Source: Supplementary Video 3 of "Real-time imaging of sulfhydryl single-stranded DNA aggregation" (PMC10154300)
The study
The authors use in situ liquid-phase transmission electron microscopy to film single-stranded DNA carrying a sulfhydryl (-SH) group at each end (SH-ssDNA), and ask how these groups and the disulfide bonds they can form affect the behaviour of the molecules in solution.

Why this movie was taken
It is the low-concentration half of a comparison between 0.5 and 5 µM SH-ssDNA; this one is 0.5 µM. The purified synthetic DNA is in phosphate-buffered saline, in a static sealed liquid cell about 100 nm thick between two 10 nm silicon nitride membranes. There are no cells, and no stain or fluorescent marker is mentioned; the image is greyscale electron contrast, with low contrast expected for DNA in liquid. Electron dose rate 60 e⁻ Å⁻² s⁻¹. Single panel, scale bar 20 nm. Playback is stated as 6 times real time; no clock is printed, and the real interval between file frames is uncertain.

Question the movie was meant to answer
At this concentration, what do the SH-ssDNA particles look like, and do their number, size, shape or position change over time?

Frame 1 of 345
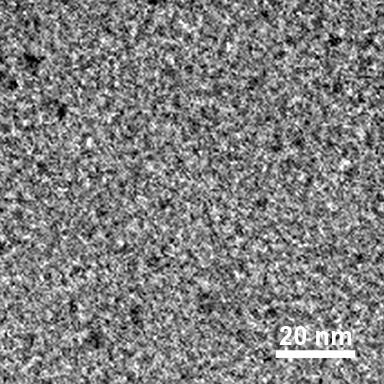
The system is single-stranded DNA with a sulfhydryl at each end, dissolved in phosphate-buffered saline. Each strand is a flexible, negatively charged chain; the salt screens its phosphates, so it can coil compactly and approach neighbours. Two thiols can oxidise to a disulfide, closing one strand into a loop or linking strands end to end into larger assemblies. Linking between strands needs encounters, so dilution should favour isolated strands or self-closure; this 0.5 µM sample tests that low-encounter case. Radicals made by the electron beam could also oxidise thiols or break strands.

At the start, the DNA shows no large aggregate or extended network. A few denser patches, roughly 2 to 4 nm across, stand slightly above the grain, several of them in the upper left, and are candidates for compactly coiled strands. Their phosphorus-rich backbones scatter electrons only a little more than water, so one frame cannot separate them from noise, and disulfides cannot be seen directly. In bulk solution at this concentration, a field about 97 nm wide and 100 nm deep would hold only about 0.3 strands on average. If several patches persist, the DNA has probably gathered on the silicon nitride, where adsorption would also slow its diffusion enough to be filmed.

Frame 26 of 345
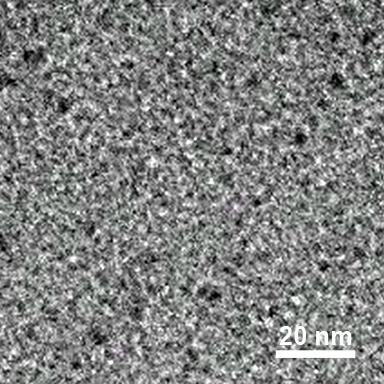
The DNA candidates are behaving as separate, surface-held particles rather than free molecules. The compact patches in the upper left recur, as do weaker ones lower down, so they are not random noise. The fine grain between them also recurs and drifts, as the texture of a solid membrane would, so membrane irregularities or beam-induced deposits remain real alternatives to DNA.

A freely diffusing coil this small would cross the field far faster than a frame, so the particles are probably adsorbed to silicon nitride, perhaps through salt-bridged phosphates. In other liquid cells, nanoparticles near this membrane move orders of magnitude more slowly than in bulk (PMC13235647).

The drift is not quite common to all. One set of particles and grain shifts about 1.4 nm and another about 0.7 nm in a different direction, probably because the two membranes carry different particles and move slightly apart. In the upper right, one particle becomes more distinct in the first frames and another stays clear with flicker. With strands pinned apart, thiols would rarely meet; closure within one strand remains possible but unseen.

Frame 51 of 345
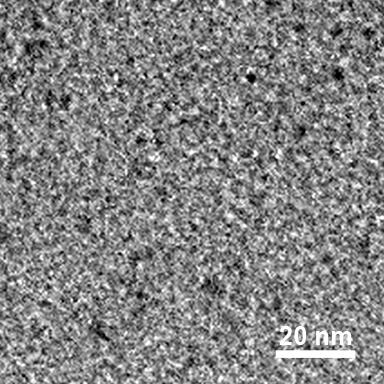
The DNA candidates stay pinned and separate. In the upper right, a patch about 22 nm from a persistent neighbour looks sharper by the end, about 2.5 nm across. It was already there, with somewhat lower contrast, in the opening frames, and the gain is no larger than the swings of empty areas. Folding of an adsorbed strand, with or without its thiol ends joined, is therefore only a guess; slow capture of DNA or salt, a beam-induced deposit, or passing membrane texture could look the same.

Its neighbour stays dense. The two also belong to different sets: their spacing grows by about 0.9 nm as the two sets, probably particles on opposite membranes, slide a further 1.3 nm past each other. Strands held on opposite membranes, about 100 nm apart in depth, could not bring their thiols together however near they look.

The particle below that neighbour stays clear for most of the interval; one weak frame does not show unfolding or loss. The upper-left and lower-central patches vary in contrast but recur at their sites, and no particles merge.

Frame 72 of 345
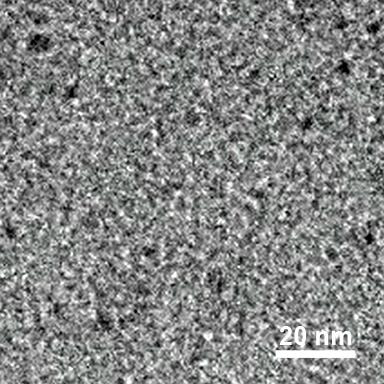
The sharp look of one DNA candidate does not last. The upper-right patch weakens again, back to about its density at the start of the movie, and stays at the same site. A strand that loosened or shifted its attachment could do this, but the rise and fall are no larger than those of empty membrane, so no folding cycle is shown, and the change reports nothing about a disulfide.

Its neighbour 22 to 23 nm away stays dense, so a general loss of focus does not explain the weakening. The particle below that neighbour persists with flicker. The larger upper-left patch, about 5 nm across, looks better defined at the end, perhaps as a coil or small cluster on the membrane.

The set that includes the upper-left particle drifts about 2 nm, which brings one at the left edge into fuller view, while the weaker set drifts about 1 nm. The two have now moved about 3.4 nm past each other since the start, which fits strands held on opposite membranes. None merge, so the strands still look surface-held and separate.

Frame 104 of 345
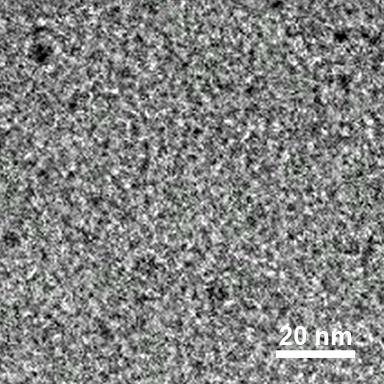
One DNA candidate appears to change its place on the membrane while the others hold theirs. The upper-right particle lowest of the group, which had kept one site on its membrane since the start, fades there near frame 90 and a patch about 2 to 2.5 nm away becomes dense and persists. A strand that let go at one attachment and was caught at another would do this; loss of one strand and tightening of another close by cannot be excluded. Neither reading involves visible joining.

The lower-central particle is a patch about 4 to 5 nm across for most of the interval and looks looser at the end. The upper-right particle well below the corner keeps its density and looks diffuse only in the last frame or so. Both changes are within the flicker of empty areas, so coiling and relaxing are not established. The upper-left particle stays dense at nearly the same size.

In the last frame everything jumps about 3.7 nm together, the grain included, so the whole image moved. Apart from that, the two sets of particles slide another 1.4 nm past each other, as particles on opposite membranes could.

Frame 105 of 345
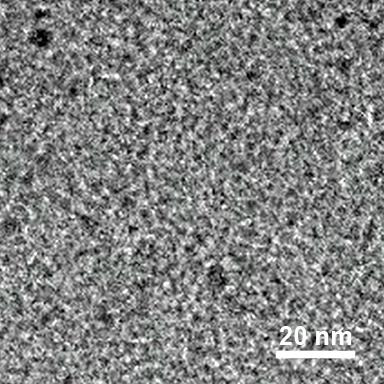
The DNA candidates do not rearrange over this single-frame step; they are carried together by about 3.8 nm, which undoes the jump of the frame before. The dense upper-left particle, the upper-right one near the corner, the faint left-edge patch and the loose lower-central patch all return with their spacing kept. Independently diffusing strands would scatter, and liquid flow would probably carry strands at different depths by different amounts, so a brief shift of the whole specimen or image is the better reading. The step cannot show which membrane holds which particle, since both move together.

The slower drift up to now does show it: since the start, the two sets of particles have moved about 5 nm past each other. A small patch about 5 nm above the upper-left particle looks more compact here, but it belongs to the other set and has been drawing closer since the start, when it lay nearly 10 nm away. The two are probably on opposite membranes, so their apparent closeness tells us nothing about whether thiols on true neighbours would join.

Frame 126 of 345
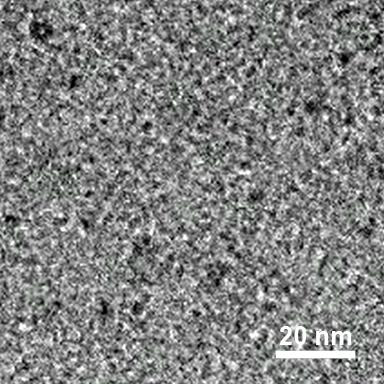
The DNA candidates keep flickering in place rather than growing or joining. The lower-central particle, loose at the start, looks denser, about 4 nm across, through the middle and is loose again at the end. This resembles its previous cycle, but empty membrane swings as much, partly because the textures of the two membranes slide over each other, so reversible coiling of an adsorbed strand is possible without being shown. Steady capture of more DNA is not supported, since the patch ends no larger.

The upper-right particle that had looked diffuse is dense through the interval, so that change was not loss. The particle that took up a new site below it remains there. The corner particle weakens only at the end, when the upper-left one also shows a paler centre; overlap of membrane texture, noise or focus could explain both.

Particles of the upper-left one's set drift about 1.7 nm and the other set about 0.8 nm, so each keeps its own spacing. None merge, giving no sign of thiol linkage between strands.

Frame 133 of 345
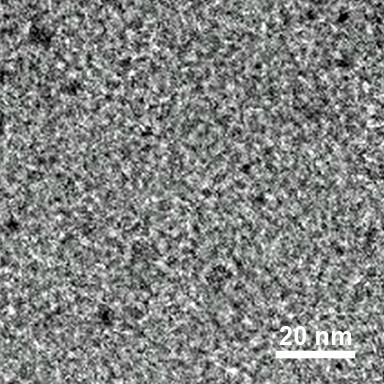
The DNA candidates remain a sparse set of separate, surface-held particles, with no lasting gain, loss or joining. The paler centre of the upper-left particle fills in by the next frame, and the corner particle soon recovers and ends compact, so both earlier changes were flicker. The upper-right particle well below the corner looks diffuse at the end, though averaged over a few frames its density hardly changes.

In the lower left, one particle recurs and ends compact while a weaker patch about 8.5 nm away fades. Their spacing has shrunk from about 13 nm at the start because they drift with different sets, probably on opposite membranes. Their approach is therefore one of projection, and the survivor neither clearly grows nor captures its neighbour.

The lower-central particle is denser just before the end, then looks like a ragged ring. A thiol-closed loop is tempting, but a diffuse patch seen through the texture of two membranes can look like this, and one frame cannot show it. Drift of about 1.5 nm again carries the particles with their membranes.

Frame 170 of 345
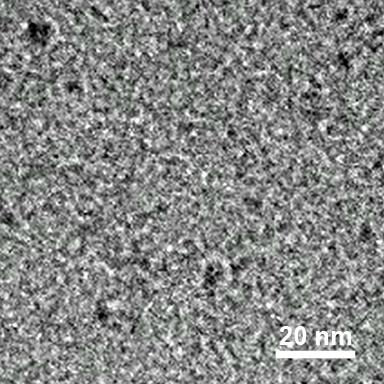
The upper-left DNA candidate comes to overlap another in projection. It ends darker and more lobed across about 5 to 6 nm, while the small patch that lay above it has moved from about 4 nm to 2.4 nm from its centre. That patch drifts with the other set, so the two are probably on opposite membranes, one passing in front of the other. The overlap adds density at the particle's upper margin, so the lobes need not mean tighter packing of a strand, and nothing shows contact.

The lower-central particle's ragged ring does not last: it is irregular, then more compact, then elongated, which weakens the idea of a stable thiol-closed loop. A weaker patch about 6 nm from it also belongs to the other set, so their nearness brings no thiols together. Between the lower-central and lower-left particles, a small patch is distinct early and gone by mid-interval; it may be a strand that detached or noise.

The upper-right particle well below the corner weakens mid-interval and partly recovers. The two sets slide about 1.7 nm past each other, each keeping its own spacing.

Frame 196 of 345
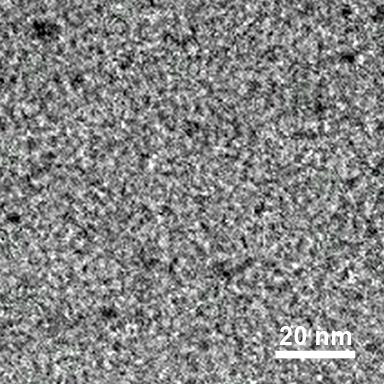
The lower-central DNA candidate seems to reach toward its neighbour, but the two are probably on opposite membranes. It is a compact patch about 4 nm across early on, weakens by mid-interval, then forms with the weaker patch beside it one irregular streak roughly 11 to 12 nm long, broken by the end. The patches' drift differs: their sites have closed from about 12 nm at the start to about 5.4 nm as the two sets slide past each other. Two patches several nanometres wide at that spacing nearly touch in projection. Strands on facing membranes would still be about 100 nm apart in depth, so the streak is not evidence that a strand uncoiled toward its neighbour or that thiols came within reach.

The upper-left particle remains dense and ends wider for the same reason, since the other set's small patch now lies only about 1.3 nm from its centre. The lower-left and left-edge particles recur, the latter compact at the end. Each set drifts about 1.5 nm, with no sustained growth or loss.

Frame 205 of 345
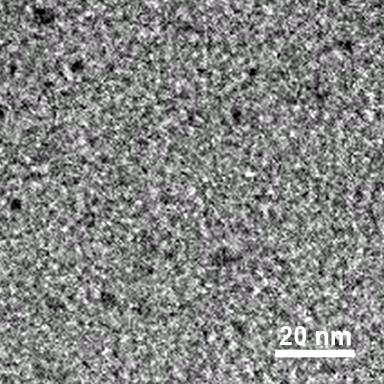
The DNA candidates stay pinned, and the apparent bridge between two of them does not last. The lower-central particle looks like a compact patch within a few frames, lengthens again briefly, and ends loose with a short tail that stops short of its neighbour. The two sites stay about 5.3 nm apart, near their closest in projection and probably on opposite membranes, so a streak can come and go as texture flickers between them without any disulfide forming or breaking.

The particle about 15 nm from the upper-left one is clear over the last frames, but its density is no higher than earlier in the movie, so no strand is shown coiling more tightly there. Two small patches right of centre darken at the end; one lies at the site of the upper-right candidate that looked sharp near frame 51, so it is no new arrival. The lower-left particle loosens slightly, while the left-edge one stays compact.

A final step of about 3.3 nm carries both sets together and takes the corner particle out of view, so its disappearance is not loss of DNA.

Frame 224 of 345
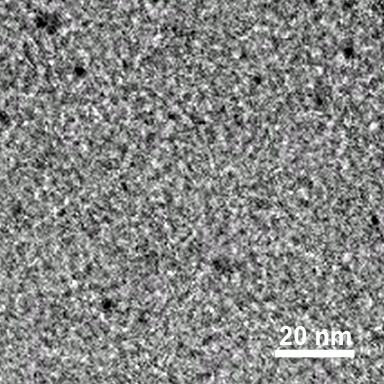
The upper-left DNA candidate and one from the other set now lie almost exactly over each other, and neither is visibly altered by it. The upper-left particle is dense through mid-interval, then looks like several lobes spread over about 6 nm, while the smaller patch crosses within about 0.3 to 1 nm of its centre. The two are probably on facing membranes, so the lobes are most simply the sum of both, rather than a coil spreading.

The nearby particle 15 nm away persists apart from brief weakening. The upper-right particle stays dense, while the left-edge one fades early and stays weaker, perhaps by uncoiling or partly detaching. The lower-central particle again lengthens, then forms two lobes about 5 nm apart, but ends as one weaker patch; with the other set's patch also about 5 nm away, such shapes give no sign of a durable disulfide link.

Of the two patches right of centre, one is visible again at its site, which was already occupied near frame 51, and the other is not. The two sets slide about 0.9 nm past each other, each still moving as a unit.

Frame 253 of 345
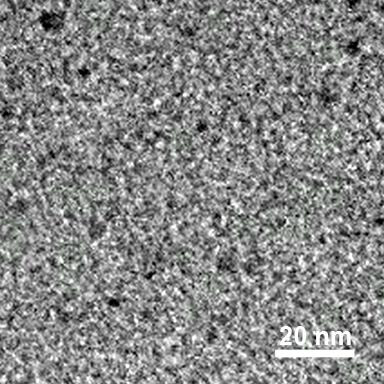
The DNA candidates remain at fixed sites on their membranes. The upper-left particle, previously several lobes over about 6 nm, looks like one dense patch again. The other set's small patch still lies within about 1 nm of its centre, so the changing outline comes at least partly from two superimposed particles and does not establish that a strand loosened and re-coiled.

The lower-central particle strengthens, nearly fades, looks dense again and ends weak from frame to frame, with a steadier average. A faint patch about 6 nm to its right, in the other set, stays separate. The lower-left particle loosens and lengthens, then ends compact.

A small patch above centre, barely distinct at first, strengthens and ends about 2.5 nm across. Its site was similarly dense around frames 170 to 205, so this is not a late arrival; an adsorbed strand may have become denser again, or membrane texture may have passed over it. The upper-right patch recalled from frame 51 persists at about the same density.

Drift is about 1.3 to 1.5 nm, with no merging or sustained growth.

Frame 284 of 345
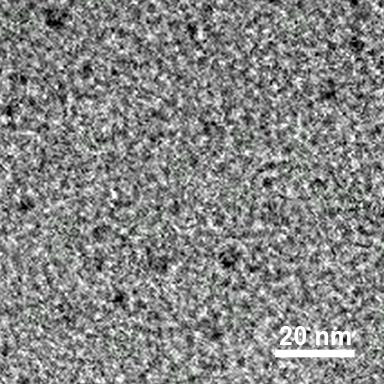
The DNA candidates remain pinned and separate. The lower-central particle, weak at the start, looks dense within a few frames and stays about 4 to 5 nm across to the end, although its average density changes little. Its similar width and its separation from the faint patch to its right, which moves with the other set, give no evidence of joining.

The particle 15 nm from the upper-left one stays dense for most of the interval and is only slightly weaker at the end, so loosening is not shown. The upper-left particle ends less dense on one side, as the other set's patch moves out from beneath it, now about 2 nm from its centre; the two pass without sticking.

Right of centre, two small patches about 14 nm apart recur over the last third. They lie on different sets, so their nearly constant spacing reflects slow sideways sliding, not attachment to one surface. They could be strands on facing membranes, although both are weak. The top patch fluctuates without net gain, while the one above centre weakens within normal flicker.

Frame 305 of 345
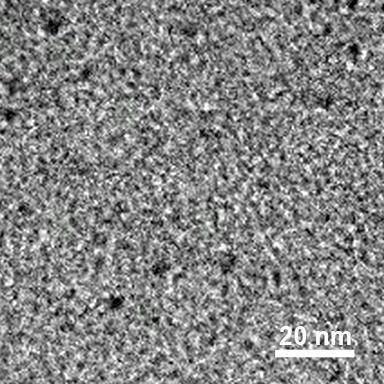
The lower-left DNA candidate varies more here than empty membrane usually does. It is dense at first, weakens by mid-interval while staying visible in the average, then returns at the same site as a sharp patch about 3 nm across. The upper-left particle stays visible throughout, so a uniform loss of contrast is unlikely; an adsorbed strand may have loosened and re-coiled, though passing texture of the other membrane could contribute.

Roughly 14 nm away, a diffuse patch between the lower-left and lower-central particles strengthens and ends more compact. Its site was already dense near frame 72, so this need not be an arrival. It drifts with the other set, so its approach to the lower-left particle from about 25 nm at the start is only apparent.

The lower-central particle looks ring-like, denser, then loose. Its neighbour about 6 to 7 nm away becomes distinct but is also in the other set, giving no sign of disulfide linkage. The two patches right of centre flicker in single frames yet persist on average. Drift of about 1 to 2 nm carries each set as a unit, with no merging or sustained growth.

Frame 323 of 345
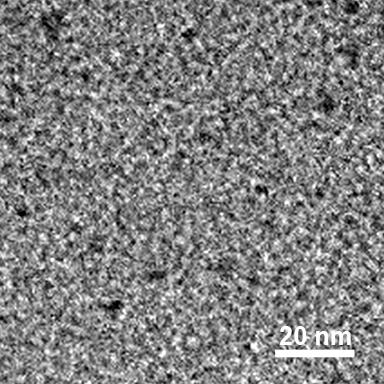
The upper-left DNA candidate ends as several lobes because another particle is emerging from behind it. The small patch of the other set, which had crossed its centre, now lies about 3.4 nm away on the opposite side from where it began. Two strands or clusters held on facing membranes could pass this way without meeting, so the lobes do not show one coil spreading.

The lower-left particle dims in some frames but stays dense on average, ending with a short tail on one side. The lower-central particle is densest just after mid-interval and ends as a faint smear. Its neighbour about 7 nm away darkens beside it, but the two move with different sets and do not merge, so a disulfide bridge is again unsupported.

Right of centre, a small patch strengthens over the last several frames and ends sharp, with a weaker partner about 14 to 15 nm away on the other set. Both sites were occupied in earlier intervals, so held strands are plausible. The top patch darkens at the end at a site where density has recurred since the start, so it is not a new arrival.

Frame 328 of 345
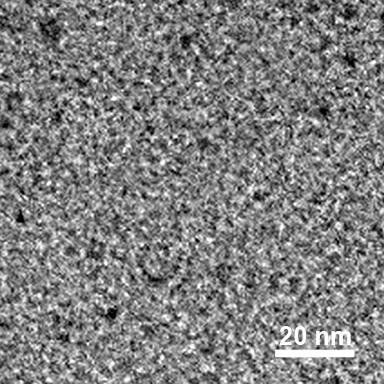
The DNA candidates again change outline where they sit, and none join. The lower-left particle draws in the short tail it had and ends as a compact patch about 3 nm across, while the left-edge one, rounded at first, ends with a point on one side. Such changes would fit a strand held to the membrane at part of its length while the rest folds in or reaches out, though membrane texture can reshape an outline this small. Neither particle changes in average density.

The top patch stays distinct through every frame and is probably held DNA. The patch right of centre keeps its site and most of its density.

The lower-central particle stays a faint smear. In the last frame, the other set's patch about 14 nm from the lower-left particle becomes an arc on a faint ring about 9 nm wide. One frame cannot show a thiol-closed loop, especially as a weak site on the facing membrane now lies within about 1 nm of it in projection. Drift of about 1.5 nm carries both sets almost equally.

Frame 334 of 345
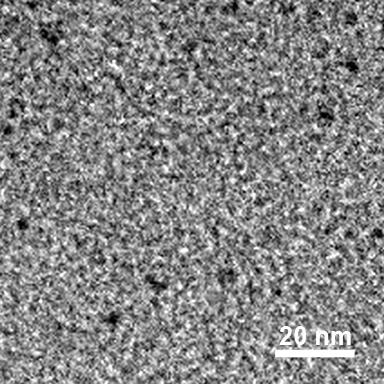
The DNA candidate about 14 nm from the lower-left particle appears as a short, dense strand-like patch, so the faint ring around it did not last and gives no support to a thiol-closed loop. By the next frame the arc is a small patch, which recurs at the same site and ends bent or elongated, about 5 nm long. An adsorbed strand could be partly coiled there with one end free, though texture from the facing membrane, which crosses here, also shapes so small an outline.

About 18 nm to its right, the lower-central particle, faint at the start, stays visible as a diffuse patch. The two are in different sets, and neither moves toward the other. The left-edge particle loses its point and becomes round. The upper-left one ends with denser lobes, one of them the other set's particle now about 3.8 nm from its centre. The top patch keeps its density on average.

Both sets drift about 1.5 nm, again fitting attachment to membranes. None merge or visibly grow, so thiol linkage between strands remains unsupported.

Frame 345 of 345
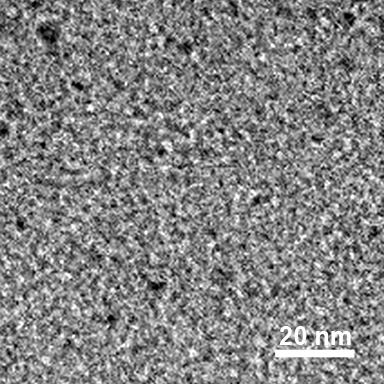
The DNA candidates end as a sparse population of separate particles held on what are probably two membranes. The upper-left one looks like a dense, rounder patch about 5 nm across, with the other set's particle now about 4 nm away on its far side; the two have passed each other without joining.

The patch about 14 nm from the lower-left particle weakens in some frames, then is compact over the last few. The diffuse lower-central particle, some 17 nm to its right, darkens briefly and fades without moving toward it. The two upper-right particles below the corner flicker and end faint in single frames; because both have varied before, this is not evidence of loss. The patch right of centre recurs at its site, supporting a held strand. A patch above centre also recurs, but it cannot be matched with confidence to the earlier one.

Over the movie the two sets slide about 13 nm past each other, and only one clear step of a particle along its membrane, about 2 nm near frame 90, is seen. No lasting merger or sustained growth appears. Pinned strands on separate surfaces would rarely bring thiols together, though closure within one strand cannot be seen or excluded.

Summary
Each strand is a flexible, charged chain with a thiol at each end. Oxidised thiols can close one strand or link neighbours, but linking requires encounters. The movie shows about ten clear, recurring dense patches and a similar number of weaker ones, mostly 2 to 5 nm across, probably single strands or small clusters held on silicon nitride. Real intervals are uncertain, so frame numbers serve as times.

The patches and the grain around them form two sets, each moving as a unit. The first holds the upper-left, corner, lower-left, left-edge and lower-central particles; the second holds weaker ones. The sets slide steadily past each other, by about 5 nm at frame 126 and 13 nm at frame 345, most simply because they lie on the two membranes. Apparent meetings are therefore crossings in projection: a second-set patch approaches the upper-left particle, overlies it near frame 230 and emerges beyond it, and another passes about 5 nm from the lower-central particle near frames 196 to 224. Jumps of nearly 4 nm at frames 104 and 105 and about 3 nm at 205 move both sets together. Near frame 90, one upper-right particle appears to step about 2 nm along its membrane.

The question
The movie answers partly. The SH-ssDNA candidates look small, sparse, compact or slightly irregular. Position on each membrane is stable: the upper-left particle stays about 77 nm from the lower-central site and 74 nm from the lower-left within roughly 1 to 2 nm, and only one clear step is seen. Number shows no clear trend; drift changes which edge particles are visible. Size shows no sustained growth, and no merger is seen. Most density changes are no larger than those of empty areas, so folding and re-coiling are not shown. The movie cannot show whether disulfides form. In the companion 5 µM movie, many more dark particles fill the field from its first frame, so particle number does rise with concentration in this pair of movies.

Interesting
First, the field holds far more candidates than the 0.3 strands expected from bulk concentration. Adsorption on two membranes could enrich DNA. I am moderately sure of surface attachment, less sure that every patch is DNA, because deposits or membrane irregularities would also move with the grain. Buffer-only and thiol-free controls would test this.

Second, two sets moving differently give depth information. Tilting of the cell, or sliding or bulging of its windows, could cause it; the movie does not say which. I am confident that there are two sets and moderately confident that they are the two membranes. A deliberate tilt series would settle it.

Third, patches that look 5 to 8 nm apart do not join, but the closest pairs examined lie on different sets and so were probably about 100 nm apart in depth. Their failure to join says little about thiol reactivity. Confidence is moderate. Separating the membranes first, then following true neighbours at higher concentration with and without reducing agent, plus gel analysis for linked strands, would test it.

